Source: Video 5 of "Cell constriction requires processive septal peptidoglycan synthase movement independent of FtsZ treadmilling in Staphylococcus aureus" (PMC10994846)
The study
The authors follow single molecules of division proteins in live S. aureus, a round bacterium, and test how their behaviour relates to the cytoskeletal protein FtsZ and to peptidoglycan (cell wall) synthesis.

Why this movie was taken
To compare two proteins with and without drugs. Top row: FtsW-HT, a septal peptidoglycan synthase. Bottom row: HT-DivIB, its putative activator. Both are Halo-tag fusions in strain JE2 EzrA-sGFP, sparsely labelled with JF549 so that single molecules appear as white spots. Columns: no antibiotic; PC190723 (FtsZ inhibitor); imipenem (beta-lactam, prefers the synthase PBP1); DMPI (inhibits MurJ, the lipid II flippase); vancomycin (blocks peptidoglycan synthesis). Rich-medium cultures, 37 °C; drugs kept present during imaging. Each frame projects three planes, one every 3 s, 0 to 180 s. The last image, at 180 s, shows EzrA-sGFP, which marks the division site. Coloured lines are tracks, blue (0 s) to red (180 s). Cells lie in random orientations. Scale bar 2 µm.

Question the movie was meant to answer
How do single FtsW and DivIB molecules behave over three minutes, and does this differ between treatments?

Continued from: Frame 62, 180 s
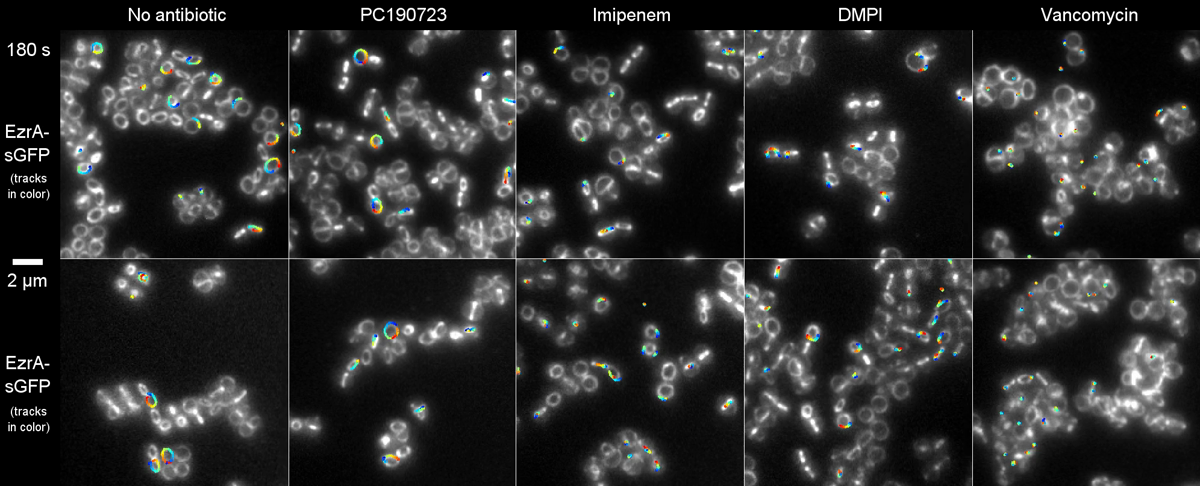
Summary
*S. aureus* builds its cross-wall inward from a midcell ring, where FtsW polymerises lipid II and DivIB probably helps activate it. At 0–6 s, both proteins sat as discrete spots that stayed bound under every treatment. By 18 s a few untreated and PC190723-treated molecules had begun to advance, and by 39 s most of those tracks had. From 63 to 111 s their paths became arcs, and a small untreated DivIB loop closed by about 105 s; others came near closure by 126–180 s, at roughly 10–16 nm/s and mostly in one sense. Under imipenem and DMPI many molecules crept more slowly, roughly 3–6 nm/s for the movers, while others stayed put. Under vancomycin nearly all tracks remained dots. The final EzrA-sGFP image placed loops on face-on or tilted rings and straighter paths on edge-on bands; slow DMPI arcs also followed rings, although some spots lay outside cells. The simplest model is that glycan-strand synthesis carries FtsW, with DivIB travelling in the same complex, and that impaired complexes creep or stall while still bound.

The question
Single FtsW and DivIB molecules move processively around the division site, some through a whole circuit in three minutes. PC190723 leaves this motion broadly intact (typical track extent about 0.6 µm, against 0.6–0.7 µm untreated); imipenem and DMPI roughly halve it to about 0.3 µm, and vancomycin nearly abolishes it. The movie answers the qualitative question clearly: the split is hinted at 18 s, present at 39 s, plain at 111 and 159 s, and the EzrA-sGFP image at 180 s gives it a location. It answers the mechanism only partly. FtsZ is not imaged here, though in a companion recording of strain COL, EzrA patches rearranged within about 12 s normally and with DMPI but persisted much longer with PC190723. In *B. subtilis* the same drug slowed synthase motion from 13 to 8 nm/s without stopping it (PMC10994842). Co-travel is inferred because the proteins were filmed separately, and one field per condition cannot give reliable speed distributions or exclude modest PC190723 effects.

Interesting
First, direction seems to be set per complex. Two FtsW paths on one untreated ring ran in opposite senses from about 70 s, and two FtsW molecules on one DMPI ring crept apart, so viewing side cannot be the reason. I am fairly confident of the paths, less so that the untreated ring held two molecules rather than one that jumped and reversed. Two-colour tracking of molecules sharing one ring would decide.

Second, inhibition is graded and uneven: under imipenem and DMPI roughly half the molecules crept while neighbours stayed put, whereas vancomycin stopped nearly all. Residual lipid II, or continued FtsW polymerisation without normal crosslinking, could drive the creepers. Local cell movement of about 0.2 µm explains some short streaks but not the curved arcs. I am confident the slow motion is real, less sure of its cause. Drug titration and catalytically inactive FtsW would test it.

Third, many EzrA-sGFP rings under vancomycin look wide, almost like cell outlines, whereas small rings and short bands are common in untreated cells. Septa may fail to constrict, or EzrA may spread around the membrane; face-on orientation and field choice could also explain it, and the widest untreated rings look about as large. I have low confidence. Three-dimensional EzrA imaging before and after drug, with a membrane stain, would distinguish these and show whether the immobile molecules are truly septal.

